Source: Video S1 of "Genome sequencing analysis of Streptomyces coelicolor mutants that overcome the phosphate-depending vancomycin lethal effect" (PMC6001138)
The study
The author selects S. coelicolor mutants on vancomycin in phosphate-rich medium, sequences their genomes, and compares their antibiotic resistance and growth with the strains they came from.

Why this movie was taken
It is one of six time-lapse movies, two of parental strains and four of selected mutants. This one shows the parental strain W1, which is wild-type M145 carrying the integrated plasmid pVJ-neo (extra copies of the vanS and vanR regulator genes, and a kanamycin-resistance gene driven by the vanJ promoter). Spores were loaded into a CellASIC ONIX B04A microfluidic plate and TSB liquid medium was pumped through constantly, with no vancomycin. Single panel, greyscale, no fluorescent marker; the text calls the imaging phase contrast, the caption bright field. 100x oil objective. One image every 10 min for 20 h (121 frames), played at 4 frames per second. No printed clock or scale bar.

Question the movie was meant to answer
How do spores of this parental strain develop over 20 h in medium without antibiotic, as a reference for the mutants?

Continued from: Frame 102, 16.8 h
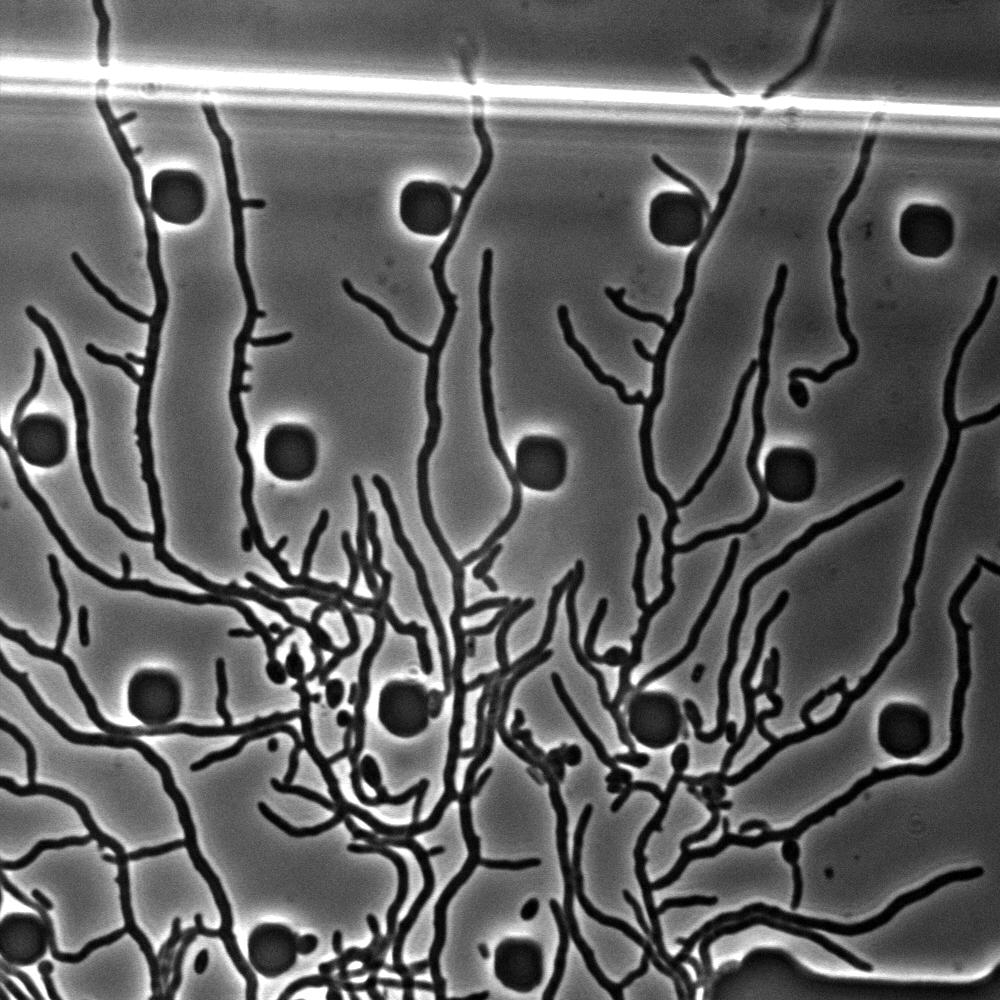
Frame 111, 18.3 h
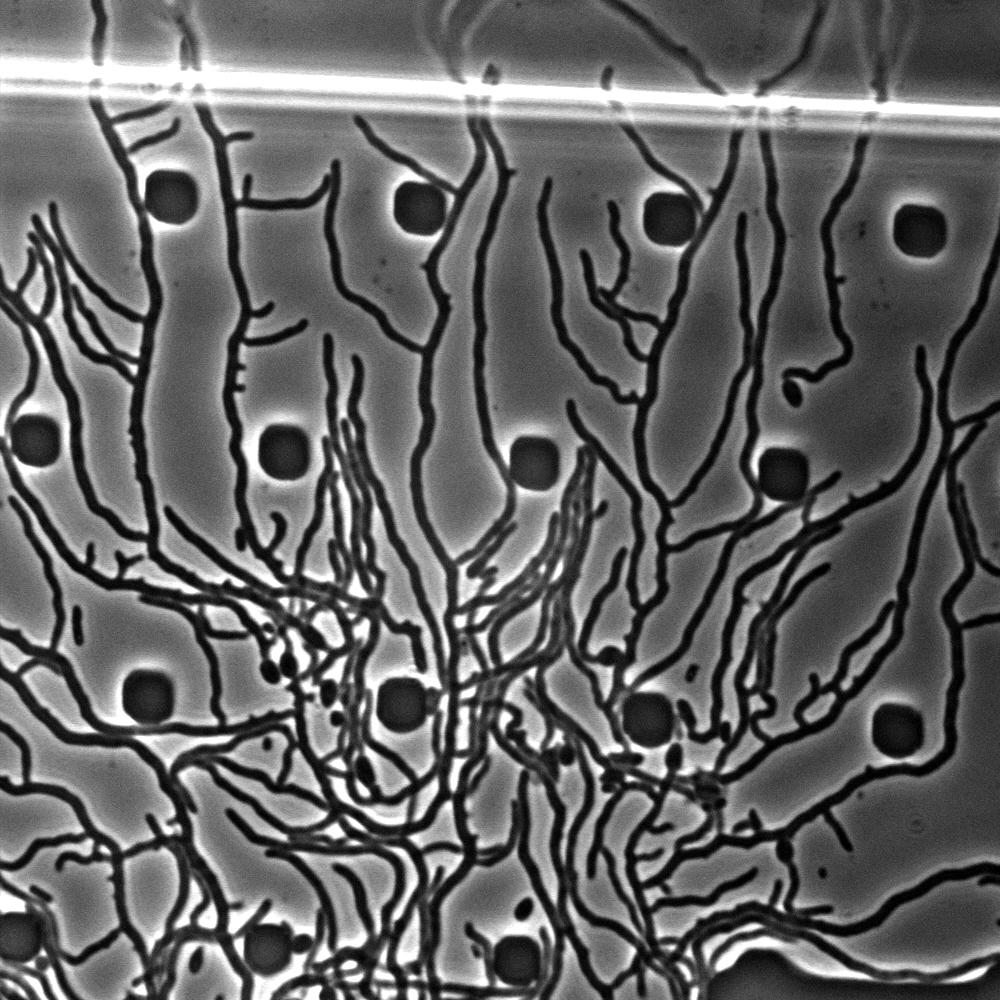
W1's colony is shifting from trunk-and-branch growth towards a meshwork, as secondary branches become full-speed explorers. Two long branches, one from the first germling's hypha and one from the bent pair's, advance to the step about as fast as the earlier leading tips. This suggests that an established tip's speed depends mainly on its own wall-building machinery.

Branch fates diverge on the central-pillar spore's trunk. One branch grows severalfold, another lengthens only modestly, and a row of stubs barely changes. This supports competition, though those stubs' polarity sites may simply have failed to mature.

Crowding now steers tips. Hyphae leaving the central tangle run in parallel bundles, probably guided by neighbouring walls in the shallow chamber and perhaps by flow. Branches from adjacent trunks meet by 18.3 h, but contact alone does not show fusion. Beyond the step some hyphae turn pale and blurred, so they have probably risen out of focus into a deeper space.

The isolated late spore's hypha passes the step and shows a possible first branch stub well behind its tip. Several spores remain unchanged despite the dense growth around them.

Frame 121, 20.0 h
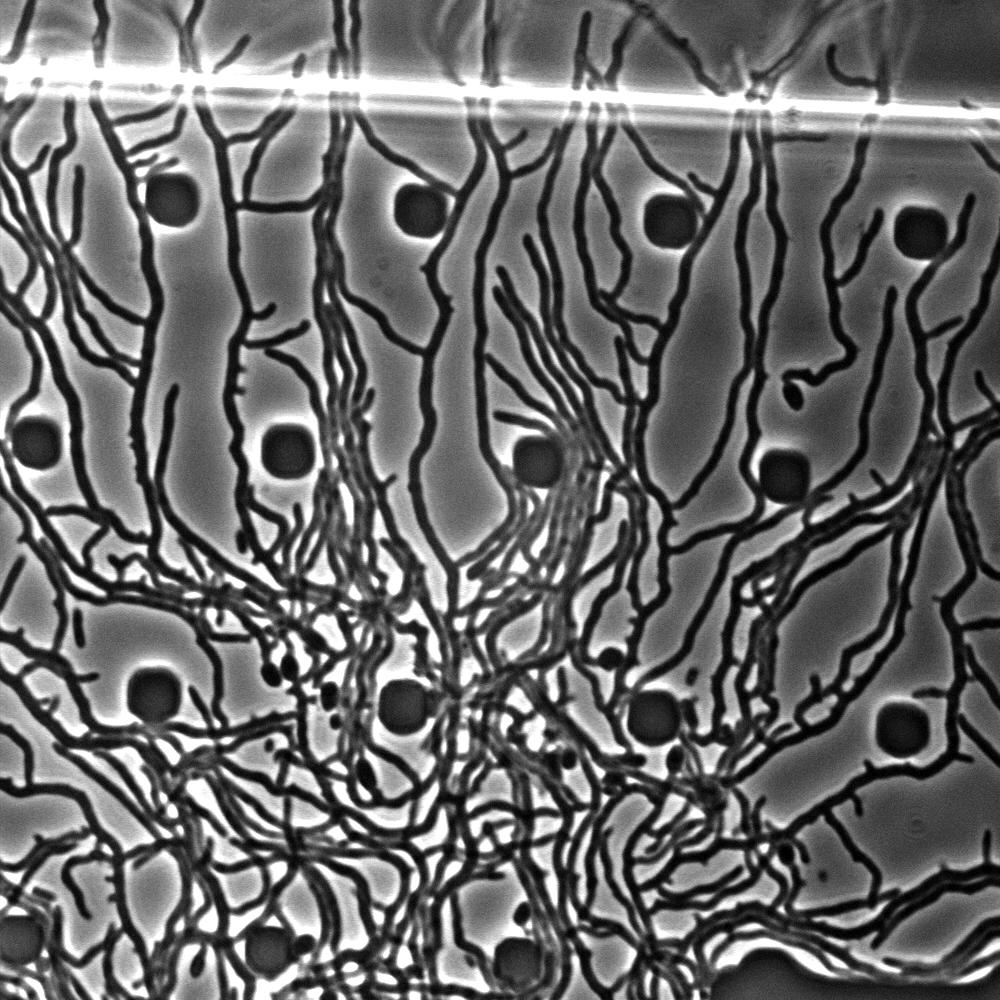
W1 ends the movie as a dense, still-expanding vegetative mycelium. Higher-order branches fill the centre while new explorers join the frontier. The bundle left of centre climbs beside an earlier branch, and parallel hyphae there have crossed the step by 20.0 h. The bundle to its right fans out after squeezing past a pillar, supporting guidance by neighbouring walls.

Branch fates now look more fixed. The row of stubs on the central-pillar spore's trunk hardly changes, and the two branches just beyond it have stalled, while branches nearer the step lengthen severalfold. Local loss of active polarity sites, perhaps DivIVA foci, therefore fits better than a general shortage of wall precursors. The isolated late spore's possible stub is confirmed as a true branch.

Several spores remain ungerminated, either deeply dormant or dead. No widespread lysis or spore chains appear; TSB flow probably sustains vegetative growth. This gives the drug-free baseline: uneven germination, then sustained tip growth and branching.

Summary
W1 grows by placing new wall at hyphal tips and then multiplying those tips. In *Streptomyces*, DivIVA complexes are known to direct this polar synthesis; no molecule is visible here. Spores swelled before sprouting, by about a third in outline area for the first germling. The first bumps appeared at about 1.3–2.3 h, on the bent pair and the first germling, a second plump spore followed around 3.2 h, and five had tubes by 7.5 h. Further spores sprouted from about 9 h to about 15 h, so germination was strongly asynchronous. Once tubes had formed, they lengthened at the tip while spore bodies stayed nearly constant in size, and extension accelerated until about 12 h. Side branches appeared from about 8.8 h, behind the tip, without stalling it. After about 12 h leading tips gained little more speed, and growth came increasingly from new tips, probably because each tip was near its limit. Visible hyphal length, including hyphae entering from outside, doubled about every 2.4 h between 10 and 17 h. Leading hyphae passed the chamber step from 14.5 h, older hyphae became branch-bearing trunks by 16.8 h, and by 20.0 h bundles and higher-order branches formed a dense mycelium, still expanding, with no visible spore chains or widespread lysis.

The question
Without vancomycin, W1 spores germinate unevenly, extend by tip growth, branch from about 9 h and build a dense vegetative mycelium by 20 h. The movie answers this clearly in qualitative terms: 0.0 and 5.0 h show dormancy and first tubes, 11.8 h early branching, and 16.8 and 20.0 h network formation. As a reference for mutants it is only partial. It shows one field, no scale bar limits absolute rates, and hyphae entering from outside make late biomass hard to assign to the original spores. The other parental movie, of W2, already shows well-extended tubes at 2.5 h, so timing differs between parental movies too. W1 alone cannot show whether extra *vanS* and *vanR* alter growth, which needs M145 and the mutants under identical conditions.

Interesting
Some spores stayed unchanged for 20 h beside growing hyphae. They may be deeply dormant, a hedge against bad conditions, or dead. The persistence is clear; the cause is not. Viability staining, or longer imaging after a heat or nutrient trigger, would separate these.

A row of stubs on the trunk from the spore by the central pillar, already present by 15.2 h, barely changed from 16.8 to 20.0 h, while branches nearer the step elongated. Initiating a branch and sustaining it may be separate steps, the second needing a stable polarity site. I am confident of the arrest and moderately so of the interpretation. Fluorescent DivIVA with a wall-synthesis label would show whether arrested stubs lose their foci.

Many hyphae ran toward the step, often in parallel bundles. Flow, nutrient gradients or contact with neighbouring walls could guide them. Alignment is clear, but guidance is uncertain because much of the growth started from below. Reversing or stopping flow, and seeding sparse spores in pillar-free chambers, would test this.

